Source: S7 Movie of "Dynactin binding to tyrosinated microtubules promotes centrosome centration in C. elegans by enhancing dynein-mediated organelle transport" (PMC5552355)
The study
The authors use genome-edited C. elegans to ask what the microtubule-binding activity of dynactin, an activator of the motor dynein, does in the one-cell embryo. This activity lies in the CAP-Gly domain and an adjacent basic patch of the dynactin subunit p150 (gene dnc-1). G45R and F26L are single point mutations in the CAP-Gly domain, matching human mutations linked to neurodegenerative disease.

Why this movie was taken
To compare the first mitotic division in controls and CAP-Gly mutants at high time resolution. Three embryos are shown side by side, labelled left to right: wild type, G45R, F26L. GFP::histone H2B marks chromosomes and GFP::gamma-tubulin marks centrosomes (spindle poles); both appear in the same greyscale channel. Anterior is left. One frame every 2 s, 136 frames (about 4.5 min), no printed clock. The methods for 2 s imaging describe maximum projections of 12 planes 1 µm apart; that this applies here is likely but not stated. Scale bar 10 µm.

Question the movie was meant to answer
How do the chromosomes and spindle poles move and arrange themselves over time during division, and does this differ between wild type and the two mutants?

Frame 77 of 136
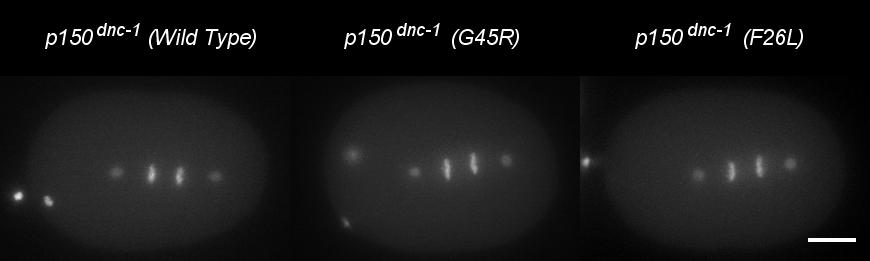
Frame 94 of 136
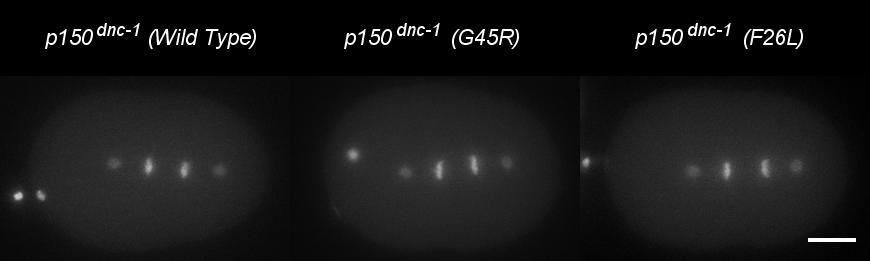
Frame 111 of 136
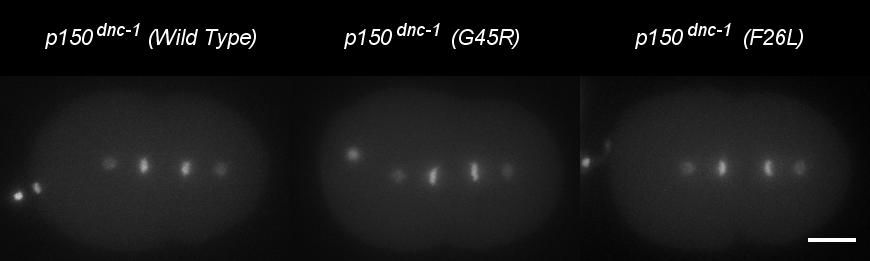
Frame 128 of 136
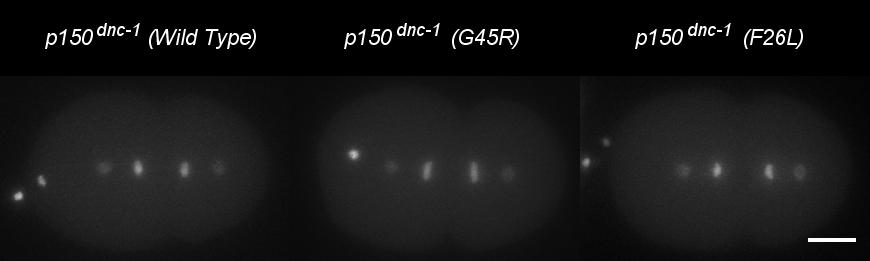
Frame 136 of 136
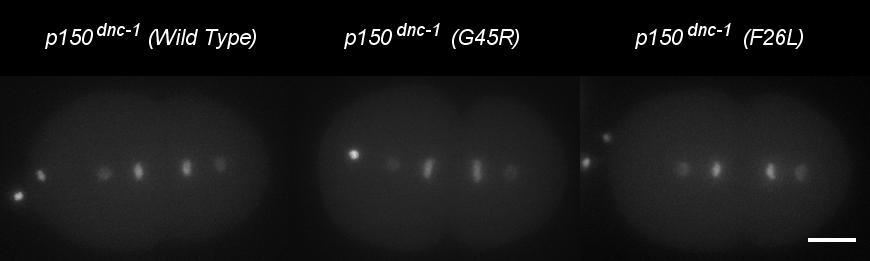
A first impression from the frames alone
A cortex-associated polar body moves in the same image direction in each embryo during anaphase, as if the cell or its cortex turns inside the eggshell. Seen: in wild type the inner polar body is almost still until about frame 70. It then creeps along the anterior margin, by roughly 6-7 µm by frame 136, while the outer body does not move. In G45R the body at the anterior-lateral margin starts in the same direction at about the same time, stretches into a streak (frames 82-94) and disappears by about frame 101. In F26L a body appears at the anterior edge around frames 94-101 and travels the same way. Motion in wild type and G45R begins before visible furrowing. Established: C. elegans zygotes show chiral cortical flows, and anaphase rotation within the eggshell has been reported. Inference: the bodies act as accidental fiducials for such a turn, and disappearance in G45R and appearance in F26L fit bodies leaving or entering the imaged depth. If so, the turn persists in both CAP-Gly mutants despite their weak rocking, so it would not need full dynactin microtubule binding. The notes treat these spots only as landmarks.

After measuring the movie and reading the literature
Polar body slides as the dividing egg turns
As a worm egg pulls its chromosomes apart, a polar body lying against the cell slides several micrometres along the front end while the one fixed further out stays put, in normal and dynactin-mutant eggs alike; this fits the already known turning of the cell, or of its outer layer, inside the shell.

What cannot be tested comes first. Only polar bodies are seen to move. Whether the whole cell turns, or only its cortex, needs a second moving mark and depth; cytoplasmic texture gave no usable signal and projection removes depth. Cause and handedness are untested.

A C. elegans egg usually carries two polar bodies at its front: one held in the shell, one against the cell. The fixed one is an internal check on stage drift. In 3 of 3 embryos of this movie the inner body slides while the other stays within 0.35 µm. In wild type it is still until about frame 67-70, then travels 6.5 µm by frame 136; chromosomes part at about frame 56. In G45R a margin body reverses, moves 3.4 µm and fades; part of the fading is focus, since that panel is refocused near frames 40, 72 and 103. In F26L a body emerges at frames 94-96 and moves 4.9 µm, with no earlier track.

In two further movies 6 of 8 embryos show a slide, one is uncertain and one is not trackable. Within-embryo controls in S6, over equal 80 s windows, give 0.1-1.1 µm before anaphase and 9.3 µm late in wild type, and 0.1-0.9 against 3.7 µm in the strongest dynactin mutant. F26L is weak: up to 2.5 µm before, 4.4 µm late. The direction on screen differs between movies, so the agreement here says nothing about handedness. The lag after separation also varies, from near zero to about 50 s.

The best explanation is rotation of the cell or its cortex inside the shell. A pure long-axis turn does not fully fit, because two bodies also approach the front pole. Retraction of the cell front is too small in wild type, but was not measured in S6 or S8.

The source paper does not discuss this; Figs 3, 4, 5, S6, S7 and S8 plot other things. The event is established: PMC7394549 describes whole-cell rotation before first cytokinesis with similar mounting, and PMC6803361 describes rotational cortical flow needing astral microtubule signals. The primary 2014 reports I know only through citations.

What is left is small: a slide consistent with the turn appears in 5 of 5 CAP-Gly mutant embryos, in a background with damped rocking. Angle and speed cannot be compared, and independence from dynein does not follow, since cortical dynein is normal in G45R.

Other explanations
(1) Cortical flow of any kind carries only the polar body, without turning the cytoplasm. A rotational cortical flow is included in the 0.8 above. A non-rotational flow: for, only the body is seen to move; against, the pole-to-equator flow of cytokinesis would move it away from the anterior pole, opposite to S7 wild type and G45R. About 0.12.
(2) Loose body displaced by anterior retraction or the opening gap under the shell. For: S7 F26L edge retracts about 12 px (2.5 µm) at y=180; G45R body changes shape; lags vary and S6 F26L wobbles. Against: S7 wild-type edge moves 1-3 px while the body travels 6.5 µm. Edge retraction was not measured in S6/S8. About 0.07.
(3) Stage drift, registration or focus. Against: fixed bodies in the same panels stay within 0.35 µm. About 0.01 for the motion; a real contributor to the G45R fading.
(4) Shared image direction is a directional signal. Three agreeing has chance 1 in 4, and S6/S8 show both directions. Rejected as evidence of handedness.

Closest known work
Nearest opened: PMC7394549, whole-cell rotation before first (P0) cytokinesis, both halves moving the same way, agarose mounting, consistent with Schonegg et al. 2014. Same: cell, stage, likely event. Differs: NMY-2 flow, no dynactin mutants.
PMC6803361 (opened): rotational cortical flow directly before contractile ring formation, increased by compression, dependent on astral microtubule signals and RhoA/actomyosin regulators. Differs: no CAP-Gly mutants.
PMC4269833 (opened): refers to the previously reported chiral whole-cell rotation of the zygote during division.
PMC11194556 (opened): embryo free to rotate in the eggshell; mainly two-cell stage.
PMC7401816 (search hit only): dynein and polar myosin, not rotation.
Schonegg 2014 and Singh & Pohl 2014 known only through citations.
LEFT AS NEW: only that a slide consistent with this turn is present in 5 of 5 CAP-Gly mutant embryos; no paper testing this was found in my searches.

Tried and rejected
Cytoplasmic texture tracking for a whole-cell turn: best lagged correlations (about 0.01-0.05, one lower patch up to 0.085 near zero shift) were no better than blank background (0.03-0.05) or showed only static pattern; not testable. Anterior retraction as the cause in S7 wild type: edge moves too little. Handedness from image direction: mixed in S6/S8 and depth is lost. G45R disappearance as proof of leaving the imaged depth: weakened by focus resets. A fixed lag after sister separation: not supported, lags vary. Automatic separation metric failed in the S6 double mutant, so it was read by eye. Automatic G45R track after frame 94 jumped and was discarded.

